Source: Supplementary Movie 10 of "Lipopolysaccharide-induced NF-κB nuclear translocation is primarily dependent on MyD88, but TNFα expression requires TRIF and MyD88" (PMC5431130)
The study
The authors film single mouse macrophages from immortalised bone-marrow-derived lines to test how two adaptor proteins of the LPS receptor TLR4, MyD88 and TRIF, contribute to movement of the transcription factor NF-κB between cytoplasm and nucleus and to TNFα promoter activity. Wild-type cells and cells lacking TRIF, MyD88 or both are compared.

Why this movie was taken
It shows the double knockout (DKO, lacking both TRIF and MyD88) after LPS (500 ng/mL in the matching figure). Green is EGFP fused to p65, an NF-κB subunit, and reports where p65 is in the cell. The cells also carry a TNFα promoter-driven mCherry reporter, which is not shown in this movie. Single panel; live confocal imaging, focal plane 0.96 µm thick, 40× objective with 2× zoom. Imaging began immediately after LPS was added, one frame every 3 min for about 15 h; the printed clock runs from 0 to 897 min. No scale bar is seen in the first and last frames.

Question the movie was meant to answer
In cells lacking both adaptors, does the distribution of p65 between cytoplasm and nucleus change over time after LPS, and if so, when and how?

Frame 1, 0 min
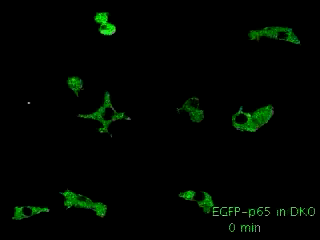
Macrophages detect LPS through TLR4, which uses two adaptor routes: MyD88, recruited at the plasma membrane, and TRIF, engaged mainly after the receptor is internalised. In wild-type cells both lead to the IKK kinases, which mark IκB for destruction; p65 is then freed, enters the nucleus and drives genes such as TNFα and that of its own inhibitor IκBα, whose product carries p65 back out. These cells lack both adaptors, so the movie asks whether LPS can still move p65 by any other path, early or over 15 hours.

At LPS addition the cells are at rest. EGFP-p65 fills the cell bodies and extends into the protrusions but is largely kept out of the nucleus, which stands out as a dark oval in the four-armed cell, in the elongated cells and in one half of the broad cell or cell pair to its right. That is the pattern expected when IκB holds p65 in the cytoplasm. A few small, rounded cells show no clear nuclear gap; the thin optical section may simply miss their nuclei, so they cannot yet be read as activated. Expression differs between cells, so the useful measure is each cell's own nuclear-to-cytoplasmic contrast. The varied shapes, from rounded to spindly and branched, suit adherent, probably motile macrophages.

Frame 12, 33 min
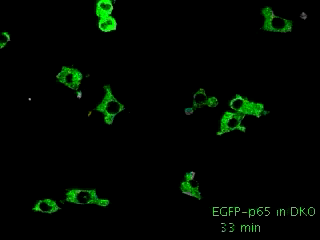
Through the window in which wild-type macrophages show their first nuclear wave of p65 after LPS, these cells keep it in the cytoplasm. In the same study's wild-type movie, nuclei outshine the cytoplasm by 15 min. Here, at 33 min, nearly every cell has a p65-poor nucleus, including the rounded cell beside the four-armed one, whose nucleus was not evident at the start but shows by 3 min, and both strongly expressing cells at the top. This fits intact IκB still holding p65, as expected if TLR4 cannot activate IKK quickly without its adaptors; IκB itself is not seen.

One cell at the lower right looks evenly filled at 3 to 6 min, has a clear dark nucleus at 9 min, fills again from 12 to 24 min and shows its nucleus at 27 min. Switching within 3 min, with no nucleus brighter than the cytoplasm, fits movement out of the thin section better than brief entry.

The cells are nevertheless lively: they extend and retract protrusions, and the broad shape proves to be two cells, which part by 12 min and later touch again. Motility therefore continues without p65 translocation.

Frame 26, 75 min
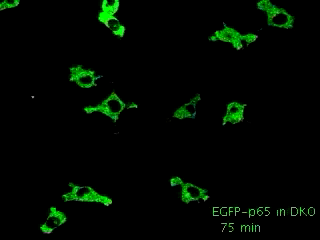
The cells still hold p65 in the cytoplasm as the window lengthens to include the slower, TRIF-dependent activation described for TLR4 (PMC7904555). With neither adaptor present, no delayed nuclear wave has appeared by 75 min. The four-armed cell is the clearest case: its nucleus stays dark throughout while its arms extend, thin and retract around it, so p65 exclusion does not depend on a steady cell shape.

Migration continues. The touching pair on the right separates by 48 min, and one cell, probably the upper partner, travels toward the upper-right cell. It sets off with a dark nucleus at 48 to 51 min, then shrinks to a small spot and breaks into separate patches, as expected if little of it lies in the thin section. Its indistinct nucleus at 75 min is therefore weak evidence of p65 entry. The cell above and left of the four-armed one also dims its nuclear gap from 42 min and looks filled at 48 min, then shows a dark nucleus again by 54 min; its nucleus never outshines its cytoplasm.

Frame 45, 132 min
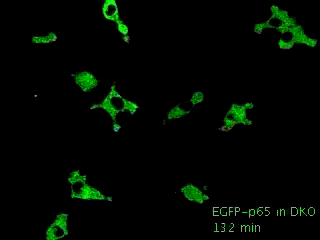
P65 stays mainly cytoplasmic past two hours, so no late wave has built up by a route that bypasses both adaptors. The four-armed cell excludes p65 from its nucleus throughout while its arms lengthen, pinch and withdraw. In the thin cell to its right, the nucleus becomes a dark gap between two p65-filled ends. The travelling cell shows a dark nucleus by 87 min, presses against its upper-right neighbour from about 102 min, and at 132 min both have dark nuclei, supporting the view that its blurred nucleus at 75 min was not p65 entry.

Two cells now look evenly filled: the four-armed cell's upper-left neighbour, abruptly from 120 min, and the lower-right cell. Both showed dark nuclei at 114 min, and both have filled and cleared before. Neither has a nucleus brighter than its cytoplasm, so the section probably passes above or below it; partial entry remains possible until they clear again.

Another macrophage crawls in from the left with a dark nucleus at 123 min, then narrows to a strip.

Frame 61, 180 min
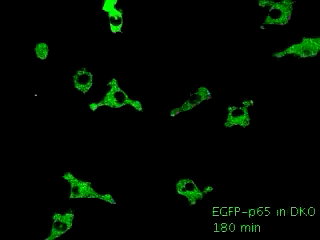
P65 remains cytoplasmic at three hours, and the two cells left open at 132 min now argue against partial entry. The four-armed cell's upper-left neighbour still looks filled at 141 min, but has a sharp dark nucleus by 147 min and keeps it. The lower-right cell clears by 141 min, looks filled at 171 min and shows its nucleus again at 174 min. Such quick switching, never with a nucleus brighter than its cytoplasm, fits a nucleus shifting out of the thin section better than a wave of import and export. The cell from the left likewise reveals a dark nucleus at 171 min before looking filled.

Motility continues: the upper-right pair parts by 147 min, and the four-armed cell has lost its lower arm from view by 180 min. The two strongly expressing cells at the top, in contact since the start, change from round to stretched shapes and still have dark nuclei at 147 min, so even abundant p65 is retained, presumably by IκB.

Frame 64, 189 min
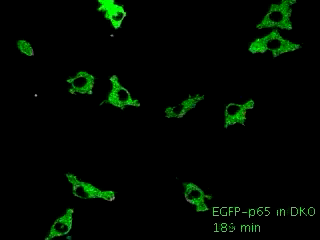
The macrophages still hold p65 in the cytoplasm, and this short interval shows how quickly the apparent filling of a nucleus can reverse. The small cell that came in from the left looks evenly filled at 180 min, shows a dark nucleus at 186 min and looks filled again at 189 min, as it changes shape and drifts away from its neighbours. In wild-type macrophages, p65 entry and export usually take tens of minutes, so the nucleus moving through the thin section is the likelier cause.

The lower cell of the upper-right pair supports this. Its nucleus is barely visible at 180 min, but becomes sharply dark as the cell crawls inward and spreads just below its partner. Its brighter side lobe is cytoplasmic, perhaps thicker there.

The four-armed cell pulls in its left arm to a thin remnant by 189 min, while its upper-left neighbour extends short protrusions. Both keep dark nuclei, so this remodelling still proceeds without visible p65 translocation.

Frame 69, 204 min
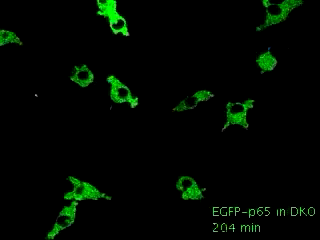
The macrophages still keep p65 in the cytoplasm, but one now needs following. The lower cell of the upper-right pair touches its partner at 192 min with a sharply dark nucleus, then detaches, pulls in its extensions and rounds up. As it does so its nuclear gap shrinks to a slit by 198 min, and by 204 min the cell is an evenly filled disc. Rounding could lift the nucleus out of the thin section. It could also be entry into mitosis, when nuclear envelope breakdown would let p65 mix through the cell; division would settle that. LPS-driven import is less likely, since no bright nucleus forms and its partner's nucleus stays dark.

Shape change alone does not abolish exclusion: the four-armed cell's upper-left neighbour is compact and rounded at 201 min with a clear dark nucleus, and the macrophage to the right of the thin cell sends out corner protrusions around a dark nucleus.

The two lower-left cells touch by about 198 min. The upper one's nucleus is fainter at 204 min, but not bright.

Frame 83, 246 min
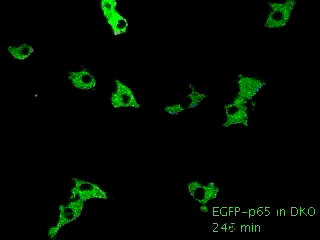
The macrophages still retain p65 in the cytoplasm after four hours, and the cell that rounded up at 204 min was not entering mitosis. By 210 min it has a sharp dark nucleus again and remains a single cell, whereas nuclear envelope breakdown would not reverse so fast without division. It then spreads and crawls down to the macrophage right of the thin cell, touching it briefly at 216 min and again by 246 min. On the way it looks filled at 219 min, shows a faint gap at 222 min, fills again, shows a small dark nucleus at 240 min and fills once more, most likely as its nucleus shifts through the thin section; its nucleus never outshines its cytoplasm.

Its new neighbour keeps a dark nucleus before and after contact, as does the four-armed cell, now drawn into a triangle. The upper lower-left cell regains its dark nucleus by 210 min, and a macrophage entering from the left has one at 240 min.

In wild-type macrophages, secreted TNFα can prolong NF-κB activity; no such secondary p65 wave appears here.

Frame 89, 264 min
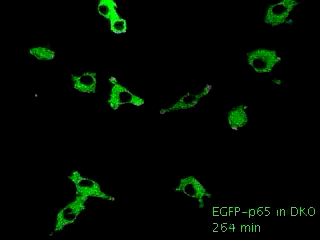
The macrophages still keep p65 out of their nuclei at 264 min, and a brief encounter between two of them ends without activation. The upper cell of the touching pair, filled at 246 min, detaches and by 249 min shows a dark nucleus. It rounds into a ring of p65-rich cytoplasm by 252 min, then keeps a broad dark nucleus. Complete export within one 3 min frame is unlikely, which strengthens the thin-section explanation for its earlier filling.

Its former partner does the reverse: its dark nucleus shrinks, persists to 258 min, and is gone at 261 and 264 min as the cell becomes compact. The nucleus has probably left the section; it is not brighter than the cytoplasm, but reappearance is needed to exclude partial entry. The four-armed cell's upper-left neighbour fills at 249 min and clears by 252 min, again too fast for a usual import-export cycle.

The thin cell remodels its protrusions and stretches out again around a dark nucleus, so motility persists without translocation.

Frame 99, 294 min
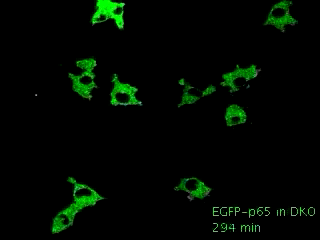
The macrophages still retain p65 in the cytoplasm nearly five hours after LPS, and the compact cell left open at 264 min has its dark nucleus back. It looks filled until about 285 min, then a small gap appears by 288 min and is distinct at 294 min. That filled period is long enough for a real import-export cycle, so timing alone cannot exclude partial entry. However, its nucleus never outshines its cytoplasm, and a gap returning small fits a nucleus moving back into the section.

The far-left cell makes the same point faster. It dwindles to a spot by 273 min, re-expands as it approaches the four-armed cell's upper-left neighbour, and shows a sharp dark nucleus at 288 min before losing it again. The neighbour it touches keeps p65 excluded, so contact triggers no visible activation.

The upper cell of the former right-hand pair throws out lobes, elongates and crawls toward the thin cell, with a dark nucleus at 294 min. Its protrusive machinery evidently works without p65 translocation.

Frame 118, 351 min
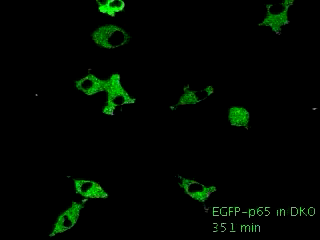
The macrophages still hold p65 in the cytoplasm at almost six hours, and one shows that even fast, strongly polarised migration needs no translocation. The upper cell of the former right-hand pair flattens by 303 min, then becomes a broad, smooth-edged disc by 312 min. It glides past the thin cell toward the strongly expressing cells, covering more than three cell widths by 351 min. Its large, sharply dark nucleus stays at the rear behind p65-rich cytoplasm, an arrangement common in migrating cells. Transmitted light of the same field shows this cell very flat, with long fibres trailing behind it, so the smooth outline is only its p65-filled body; it probably advances by one broad, actin-driven front, though actin is not seen.

The compact cell below its starting point looks evenly filled from 303 min onward. Such a long fill leaves partial entry open, but its nucleus never outshines its cytoplasm.

The small cell beside the four-armed cell's upper-left neighbour wedges between these two by 312 min, where p65 no longer separates its outline; transmitted light shows it rounded up on them by 342 min. Both larger cells keep dark nuclei throughout this contact.

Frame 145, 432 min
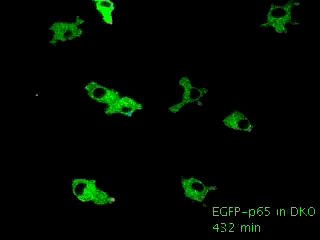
The macrophages still hold p65 in the cytoplasm past seven hours, but one of them now dies. The small cell wedged against the four-armed cell and its neighbour sends out rounded, p65-containing blebs at 411 to 417 min, and transmitted light of the same field shows this rounded cell burst into blebs at 408 min and become bright fragments by 420 min, as in apoptosis, though no death marker is used. Its larger neighbours survive: the upper-left one keeps a dark nucleus, while the four-armed cell looks filled at 420 min and shows a small dark nucleus by 432 min. By then a bright body lies against the four-armed cell.

The long-filled compact cell regains its nucleus abruptly, from filled at 357 min to a clear gap at 360 min that persists through 432 min. Export would hardly finish in 3 min, so displacement from the thin section is the likelier cause.

The fast glider sends a long process backward by 378 min, withdraws it by 405 min and rounds up, then spreads with spiky protrusions; its dark nucleus, lost while compact, is back by 423 min. The lower-left pair press together with both nuclei dark through 420 min; at 432 min only one nucleus is visible.

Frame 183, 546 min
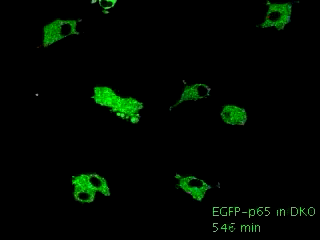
The macrophages still hold p65 in the cytoplasm past nine hours. The central touching pair fills repeatedly but also keeps clearing. Both nuclei are dark at 450 and 471 min and both cells look filled at 489 min. The upper-left partner's nucleus is then dark from 492 to 525 min before refilling, and the four-armed cell shows a small dark nucleus at 483 to 486 min and again at 510 min. Such brief reversals favour nuclei moving through the thin section, although partial entry cannot be dismissed at 546 min; no nucleus outshines its cytoplasm.

The four-armed cell's free edge becomes ragged and by 546 min carries rounded, p65-containing bodies. Transmitted light of the same field shows bright fragments of the dead small neighbour gathering on this side from 432 min, so these bodies are probably its remains, stuck to the living cell; uptake by phagocytosis is possible but not shown, and blebs of the cell itself cannot be excluded.

The lower-left pair settles the doubt from 432 min: both nuclei are dark by 450 min and remain so while the cells press together. The former fast glider regains a broad, smooth edge around a dark nucleus, so polarisation is reversible without translocation.

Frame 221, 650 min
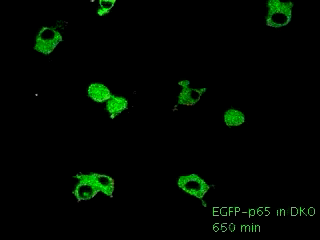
The macrophages still hold p65 in the cytoplasm eleven hours after LPS, at 660 min on the printed clock, and the central pair now argues against a late response. The four-armed cell, filled at 546 min, has a dark nucleus at 549 to 552 min, at 576 to 588 min and again at 645 to 654 min, refilling in between. Its partner shows a dark nucleus at 576 and 582 min before both become compact and filled at 660 min. The rounded p65-containing bodies at the four-armed cell's edge persist to about 618 min and have largely left the section by 639 min; transmitted light still shows a few beside it. The cell itself stays whole, so they do not mark its own death and probably remain from its dead neighbour.

The compact cell on the right repeats the link with shape: its nucleus fades at 540 to 549 min, is sharply dark from 552 to about 615 min, shrinks to a faint gap by 624 min and is lost from 627 min as the cell rounds. Gradual p65 entry could look similar, but the nucleus never outshines the cytoplasm.

In the lower-left pair, the lower cell has a p65-containing spot inside its dark nuclear area, clear by 636 min. This may be cytoplasm in a nuclear fold; the surrounding nucleus still excludes p65.

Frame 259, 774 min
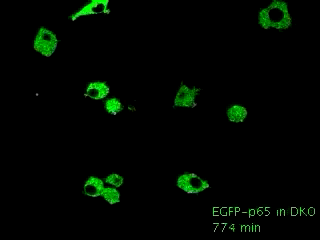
The macrophages still show no p65 wave near 13 hours, but one now divides. In the lower-left pair, the upper cell's dark nucleus fades from view after about 693 min while it presses on its partner. At 714 min the cell abruptly rounds up and draws aside, and by 717 min it is an evenly filled, dimmer disc. That fits nuclear envelope breakdown: p65 mixes through the cell without import and is diluted by the former nuclear space. Transmitted light of the same field shows a smooth sphere that has become two cells by 756 min; the second daughter enters the p65 section at 771 to 774 min, with a faint nuclear gap as exclusion returns. Its partner keeps a dark nucleus and loses the internal spot by about 741 min, as a transient nuclear fold might.

The four-armed cell's upper-left partner shows a dark nucleus intermittently from 696 to 723 min and steadily from 765 min. The compact right-hand cell looks filled except for a faint gap at 684 min and a clearer one at 714 min, so its nucleus is intact. The four-armed cell, with a small p65-containing fragment beside it, remains filled. Partial entry stays open there, though its nucleus is not brighter.

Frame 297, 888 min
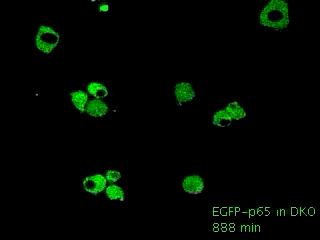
The macrophages still show no LPS-driven p65 wave near 15 hours, and the even filling of several is cell division. The compact right-hand cell keeps a faint nuclear gap at 792 min; by 795 min the gap is gone and its p65 signal drops by about a third, as when the nuclear envelope opens and p65 spreads into the nuclear space. It is one disc at 819 min and two cells at 822 min, and dark nuclei return from about 843 min. The four-armed cell's upper-left partner follows: its nucleus is dark to 822 min, lost by 828 min, and the round cell splits at 852 to 855 min, one daughter showing a dark nucleus from 861 min. Transmitted light of the same field shows both divisions. Chromosomes are not labelled.

Both lower-left daughters have dark nuclei at 870 to 873 min. The four-armed cell re-expands and excludes p65 clearly at 807 to 813 min, so it was not dying. From 873 min it too becomes a dimmer, evenly filled disc, and transmitted light shows a large smooth sphere, so it has probably entered mitosis. The lower-right cell, nucleus dark to 816 min and filled from 822 min, starts to dim at 888 min. The thin central cell, filled since about 831 min, is rounded without these signs; partial entry remains open there.

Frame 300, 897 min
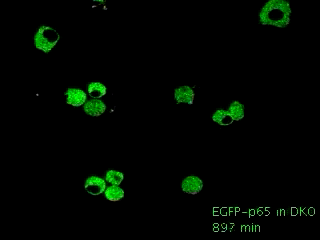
The macrophages end the 15 hours with p65 still mainly cytoplasmic and no cell showing a nucleus brighter than its cytoplasm. The last minutes again show how filling can mislead. In the central trio, the daughter with a dark nucleus loses it at 894 min and regains it by 897 min, just as the large lower-left cell's nucleus fades and returns. Two cells changing together this fast points to a small focus shift, not import and export.

The second daughter of the right-hand pair briefly shows a small dark gap at 891 to 894 min, supporting renewed exclusion after division. The four-armed and lower-right cells stay evenly filled discs, and the lower-right cell's p65 signal has fallen by about a quarter since 882 min; with both appearing as smooth spheres in transmitted light, they are probably in mitosis and have not yet divided. The thin central cell alone leaves weak partial entry unresolved.

Overall, the cells migrate, divide and in one case die without a detectable LPS-driven p65 wave, consistent with TLR4 needing MyD88 or TRIF to release p65. In the same study, nuclei do brighten within the first hour in wild-type, TRIF-lacking and some MyD88-lacking cells.

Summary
In wild-type macrophages, LPS-bound TLR4 uses MyD88 and TRIF to activate IKK. IκB is then degraded and p65 enters the nucleus; newly made IκBα later helps export it. These cells lack both adaptors, and their p65 stayed mainly cytoplasmic from 0 to 897 min, presumably still held by IκB, which is not imaged. No nucleus became brighter than its cytoplasm. Several cells looked evenly filled at times, but most regained dark nuclei, often within 3 to 6 min, as expected if nuclei shift through the thin section.

The cells remained active. They remodelled protrusions throughout, and one glided rapidly with a broad front from about 312 to 351 min. One small cell blebbed and fragmented from 408 min, and its remains probably formed the p65-containing bodies seen on the four-armed cell until about 618 min. From 714 min, three cells rounded, filled evenly, dimmed and divided (two cells by 756, 822 and 855 min), and two more were rounding up at the end. By 897 min most cells were compact, and several still had sharply dark nuclei.

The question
Largely answered for a strong response. The movie shows no strong or synchronous p65 translocation after LPS, either early (33 min), in the delayed TRIF window (75 to 132 min) or later. Dark nuclei in most cells at 180 and 264 min, in several at 546 min and in the upper-left and upper-right cells at 897 min show this best. The same study's companion movies show what a response looks like: nuclei brighten by 15 min in wild-type cells, by 21 to 33 min without TRIF, and more weakly and later (one cell at 57 min) without MyD88. Apparent filling here was scattered, and mostly accompanied compaction or mitosis. Weak, partial entry is not excluded in cells that stayed filled, such as the thin central cell after 831 min. One field per genotype supports, but does not by itself prove, that losing both adaptors is the cause.

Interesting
1. Most cells changed from spread or branched to compact by 897 min, and one died. This could reflect weaker adhesion, approaching mitosis, light stress or an adaptor-independent LPS effect. The change is clear; the cause is not. Film DKO cells without LPS and with less illumination, labelling actin and a death marker.

2. Divisions clustered late, with two cells present by 756, 822 and 855 min. p65 was excluded until shortly before, spread evenly and dimmed by about a third in one clear case, then was excluded again from daughter nuclei. Mitotic mixing could therefore mimic translocation in single-cell traces. Division is clear in transmitted light of the same field; envelope breakdown is inferred. A histone label with z-stacks would test it; counting divisions with and without LPS would test whether the timing is chance.

3. One cell switched from spiky protrusions to fast gliding, and later back to spiky and then to broad again. This suggests reversible migration modes independent of p65 translocation. The switch is clear, but this is one cell, and its smooth outline hides fibres that trail behind it in transmitted light; LPS dependence is unknown. Track many cells with actin and Rac reporters, with and without LPS.

